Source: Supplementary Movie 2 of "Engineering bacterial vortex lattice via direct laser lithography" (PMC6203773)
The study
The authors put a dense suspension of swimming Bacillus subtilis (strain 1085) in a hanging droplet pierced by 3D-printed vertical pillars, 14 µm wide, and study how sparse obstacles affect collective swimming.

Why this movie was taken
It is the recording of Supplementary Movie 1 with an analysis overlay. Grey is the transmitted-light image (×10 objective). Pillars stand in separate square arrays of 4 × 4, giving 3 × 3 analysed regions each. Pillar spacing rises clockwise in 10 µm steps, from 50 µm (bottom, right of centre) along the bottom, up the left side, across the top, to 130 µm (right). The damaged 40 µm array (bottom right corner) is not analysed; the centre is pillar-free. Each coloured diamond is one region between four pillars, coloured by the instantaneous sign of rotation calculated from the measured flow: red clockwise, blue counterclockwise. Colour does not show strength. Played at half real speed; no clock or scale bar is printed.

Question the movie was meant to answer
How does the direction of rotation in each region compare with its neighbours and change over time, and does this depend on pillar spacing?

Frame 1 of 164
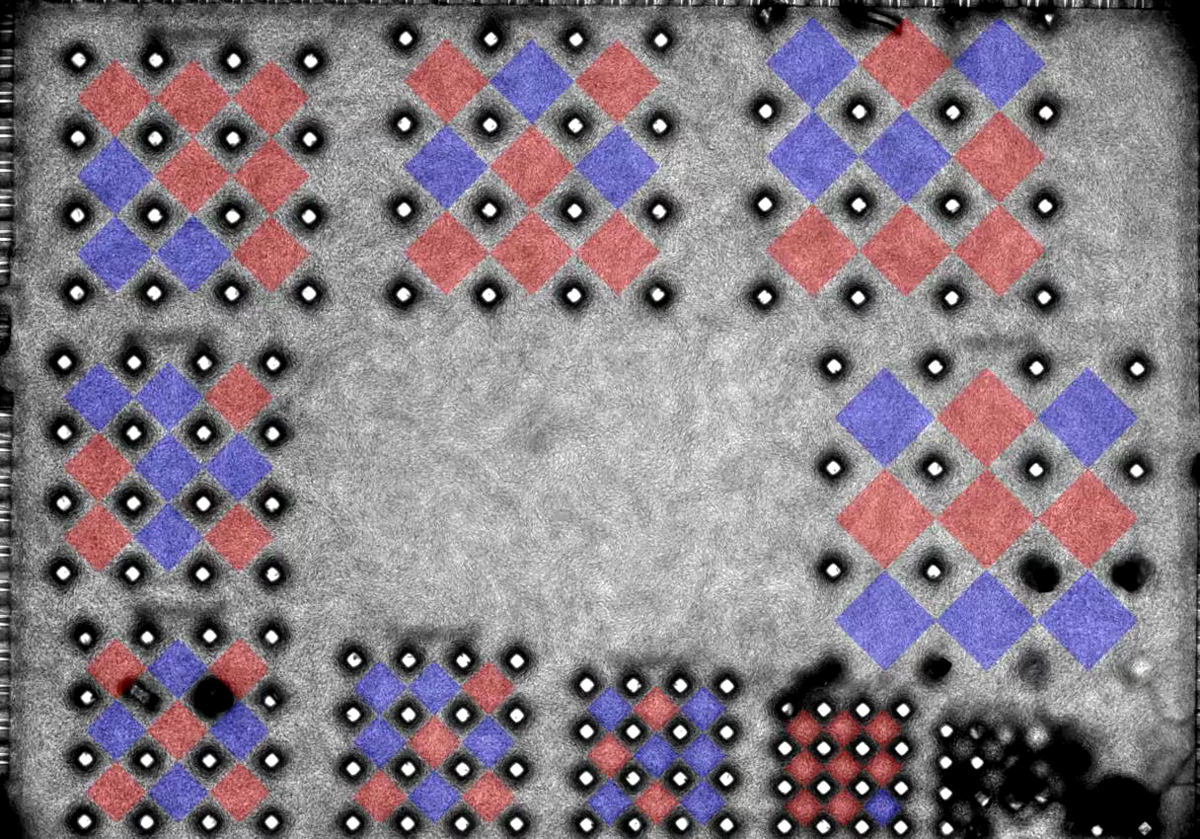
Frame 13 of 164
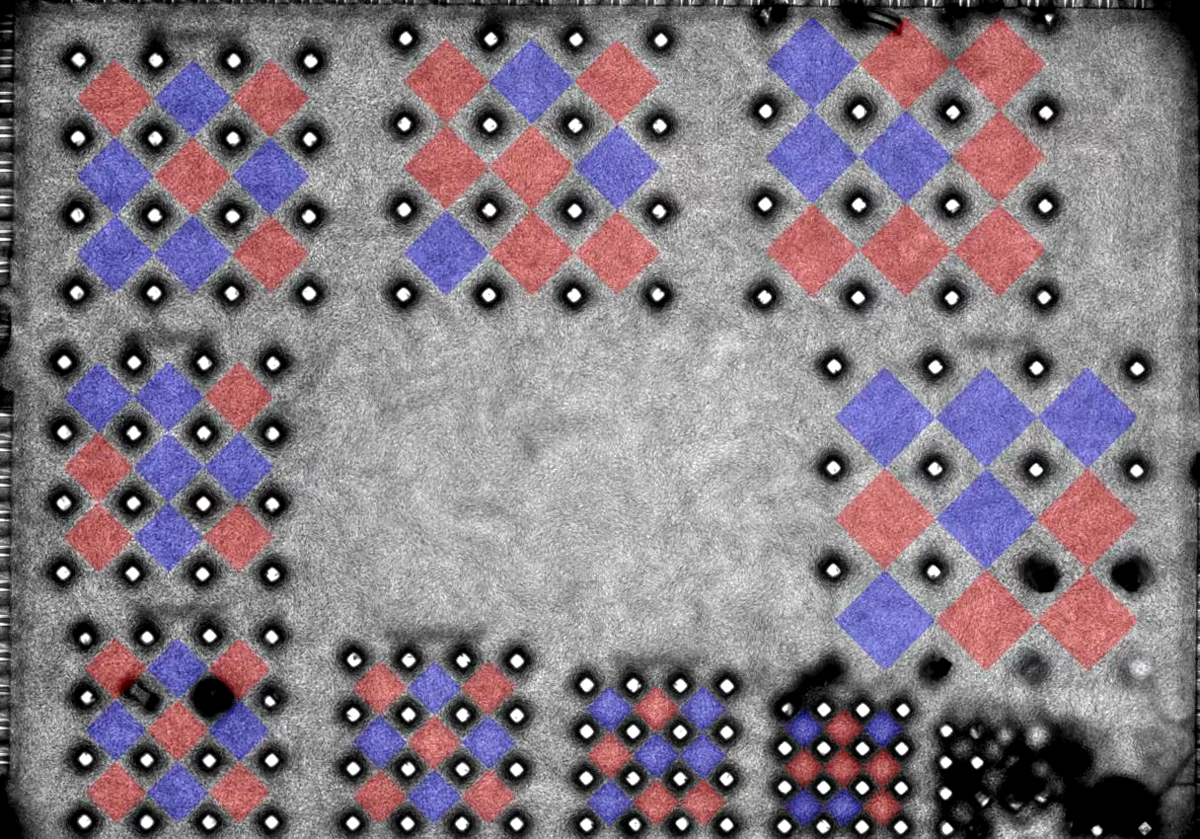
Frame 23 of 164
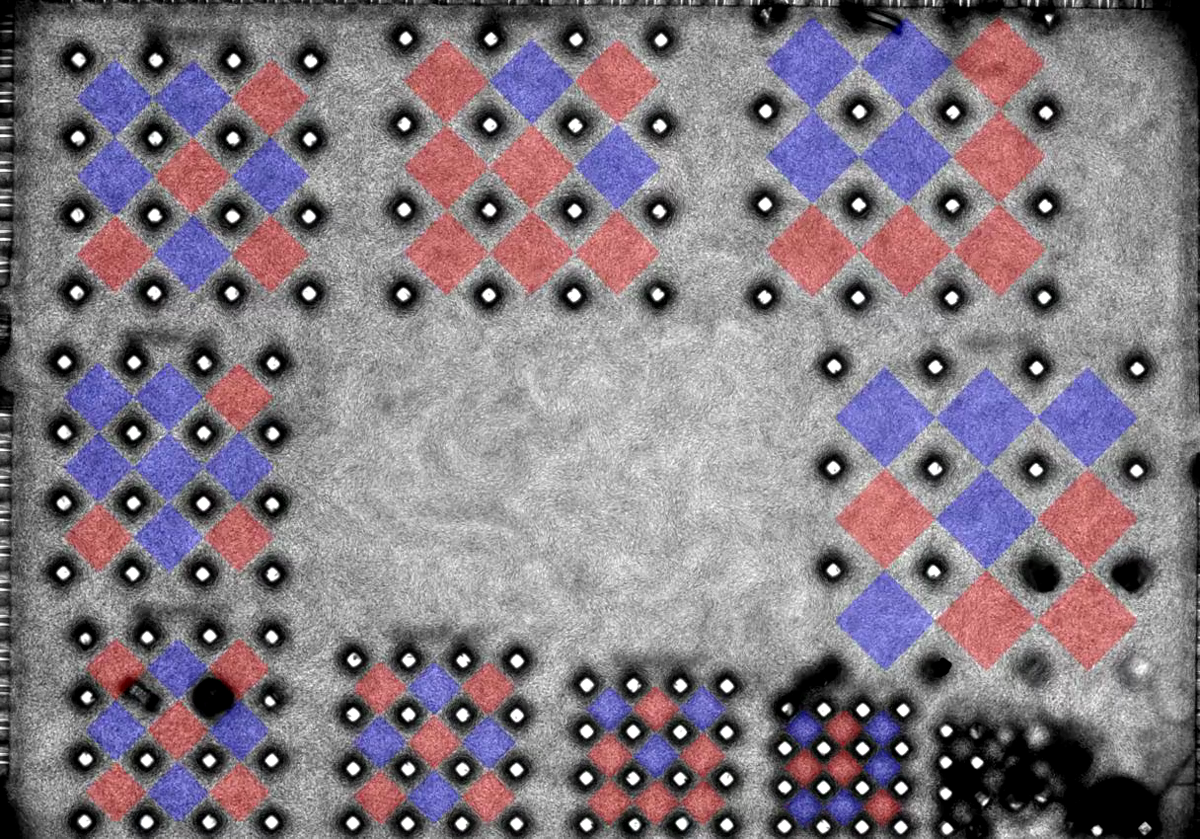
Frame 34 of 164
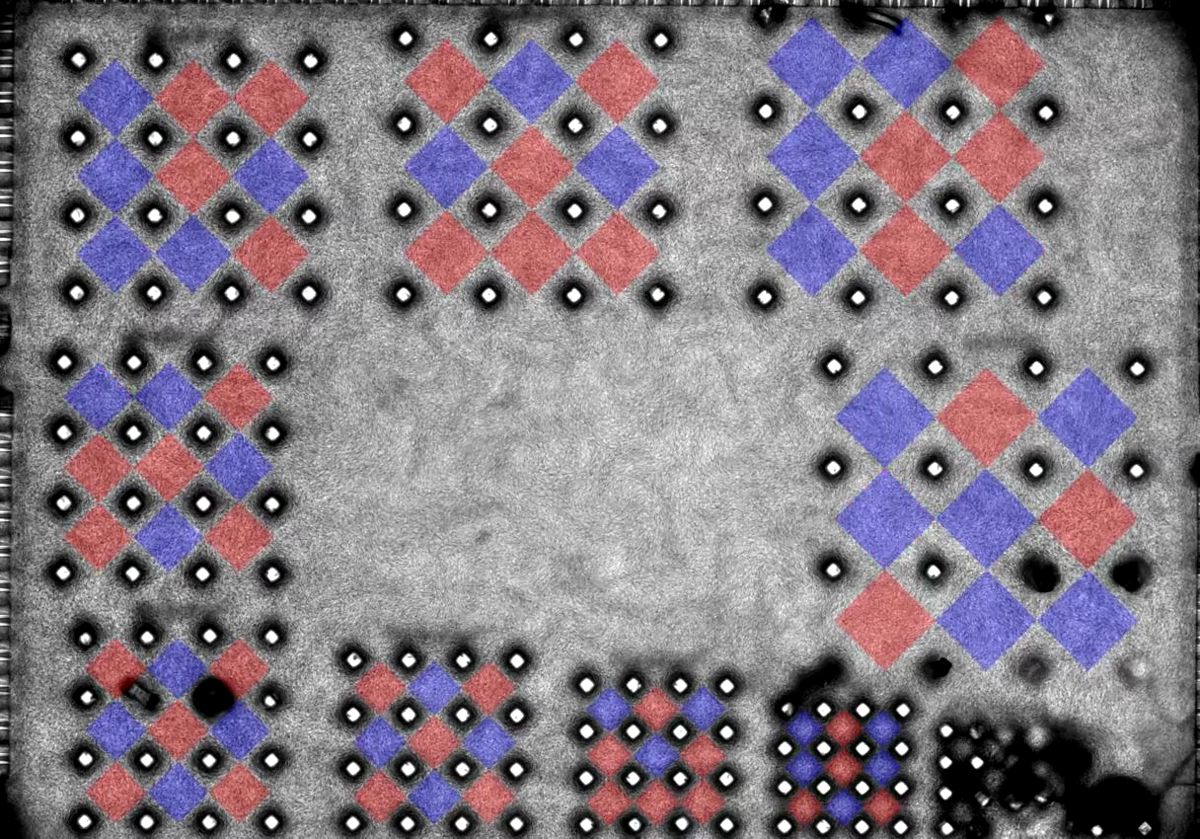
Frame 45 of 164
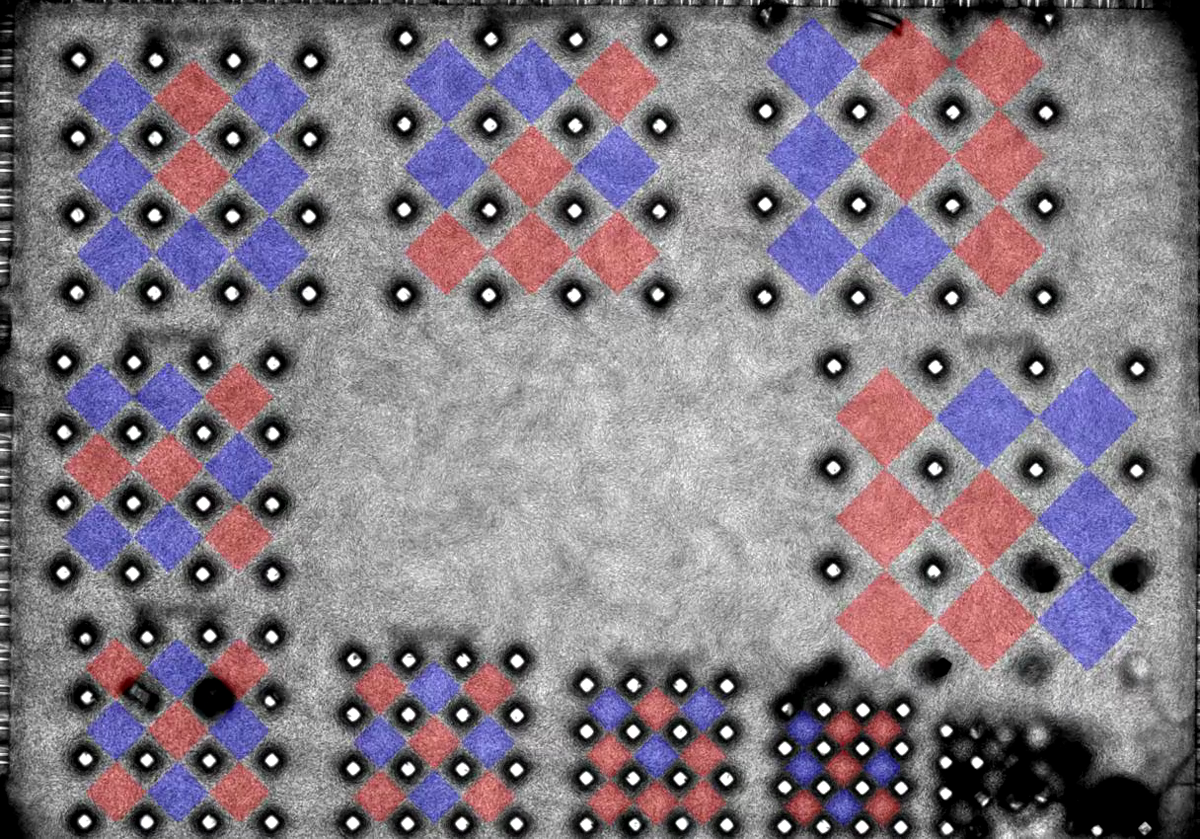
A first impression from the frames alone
Six of seven separate arrays choose the same checkerboard (centre and corners clockwise); only 60 µm takes the other. Seen: the complete patterns at 70, 80, 90 (frame 112) and 120 µm (frame 108) all have a clockwise centre. So do the near-matches at 100 µm (frames 66-84) and 110 µm (frames 1 and 33). The 60 µm array has a counterclockwise centre when ordered (frame 5 and later). The summary compared only 60, 70 and 80 µm. Inference: in a 3 × 3 array the two checkerboards are not equivalent, because one has five clockwise and four counterclockwise swirls. Even a weak chiral bias of the swimmers or of the droplet could therefore select the phase. Flow coupling between arrays is an alternative. If choices were independent and unbiased, six or more of seven alike would occur about once in eight, so this is suggestive only. The opposite 2 × 2 patterns in Supplementary Movie 9 do not contradict it, because even arrays have equal numbers of both signs.

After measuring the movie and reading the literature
Matching swirl arrays show no proven handedness
Most small pillar arrays of swimming bacteria in this one droplet lean to the same one of two possible swirl patterns, but other arrays in the study take the opposite one and some matching neighbours are joined by swirls in the gaps between them, so the match is no evidence that the bacteria prefer a direction.

What decides the cause, repeated fillings or an inverted chamber, is not in these movies. The pattern is seen; its cause is untested.

A 3 × 3 array of swirls that alternate in direction has two checkerboards: clockwise or counterclockwise in the centre and corners. The first reader saw six of seven arrays with the clockwise one and suggested that a weak handedness of the bacteria selects it.

The count is right as worded, and 7 of 9 arrays lean that way on average. Its parts are unequal. Only 70 and 80 µm hold the pattern throughout (97-98% of frames). 90 µm completes it in 6% of frames, 120 µm in four frames, 100 and 110 µm never; 60 µm is mostly in the opposite phase. Sign-shuffled histories of the 100-120 µm arrays touch an equally good clockwise match in 25-33% of cases. The clip is 5 s of one droplet, although the lean persists over the next 5 s. Independent flow confirms the overlay for 70-130 µm but not well for 50 and 60 µm.

Handedness should also show in other odd arrays. In the size-scaling experiment only 2 of 5 have clockwise corners: 3 × 3 and 7 × 7. The 5 × 5 array is counterclockwise for 133 s, and both isolated vortices lean counterclockwise. Over both experiments clear phases split five to four, or five to two without the isolated vortices, which a weak bias could still fit. The authors report no favoured direction in open suspension and plot vorticity fluctuating about zero; my 10 s gave a slight clockwise mean.

A plainer possibility is that neighbouring arrays are not independent. In 3 of 7 gaps (100|90, 90|80, 80|70) alternating swirls continue the checkerboard, at 1.1-1.8 s-1, against a spread of 0.25 in the open centre; Fig. 1a shows them too. If such swirls carry phase, 70, 80 and 90 µm are one choice. But among bridged pairs of ordered arrays 2 of 3 match, and the weakly bridged 70|60 pair does not. Locking is therefore an even bet, and chance remains a serious rival.

The paper states both configurations and the absence of a favoured direction, plots the signs, and spaced later arrays to reduce interactions. It excluded most of the 80 µm array for damaged pillars. Phase tally and bridging are not discussed in the parts I read; Figs 2-5 were not viewed. The handedness reading is not supported, and the matching is visible in Fig. 1a.

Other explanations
1. Independent arrays, pure chance (about 35%). For: six or more of seven alike has two-sided p 0.125, before allowing for choosing the best frames; 70|60 disagree despite a weak bridge. Against: strong alternating swirls in the 70-80-90-100 gaps make independence doubtful.
2. Chiral bias of swimmers or droplet (about 8%). For: all six arrays from 70 to 120 µm lean to the CW phase in both 5-s halves, 50 µm too in the overlay; odd arrays of n at least 3 with a clear phase split 5 CW to 2 CCW (70, 80, 90, 3×3, 7×7 against 60, 5×5); free-area vorticity in my 10 s is slightly CW, -0.09 s-1, frame SD 0.14, local rms 2.6; PMC11929451 says surface asymmetry can bias rotation. Against: counting the 1×1 arrays the split is 5 to 4; the isolated vortices, the most direct test, lean the other way (rough z 3.5 and 1.8); 5×5 is CCW for 133 s; CW fractions in disordered arrays are 0.51, 0.60, 0.52, 0.44; the paper's 61-s vorticity trace fluctuates about zero.
3. Wall, debris or damaged pillars setting flow (about 6%). Not excluded for 80 µm (distorted pillars) or for the isolated vortices near a wall.
4. Colour or overlay error (under 1%): independent flow reproduces 70-130 µm; 50 and 60 µm not well checked by it, but Fig. 1a shows the 60 µm phase.

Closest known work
Nearest opened: PMC6203773 itself. Same: two configurations, no favoured direction, signs plotted, inter-array interaction acknowledged. Left as new: only the tally of phases and the measurement of bridging swirls in gaps; phase locking is untested.
PMC11929451 (Vortex reversal, PNAS 2025; passages opened): bacteria in wells with symmetric top and bottom surfaces to cancel systematic rotation bias, CW fraction about 0.5; says chirality could make an asymmetry. Same question, solid wells instead of pillars.
PMC8488682 (Beppu 2021) and PMC4869837 (Wioland 2016): not in the open collection, so known by title and citation only; the Beppu work on chiral bacterial vortices may be nearer than anything I could read.
Eight searches gave nothing nearer.

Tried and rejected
- Overall clockwise excess: fractions of 0.44-0.60 across arrays; a full CW-centre pattern alone gives 0.56.
- Free-area vorticity: small CW mean in 10 s, no clear offset in the paper's 61-s trace; I did not compute a standard error.
- CCW lean of the isolated vortices as a bias of opposite sign: two vortices near a wall in one droplet cannot carry it.
- Counting 70-80-90 as one choice gives 3 CW to 2 CCW among odd arrays of n at least 3, but that grouping assumes the untested locking; ungrouped it is 5 to 2.
- My flow fails at 50 µm and is poor at 60 µm. The weak 70|60 and 110|120 gap signals would not survive correction for seven gaps.

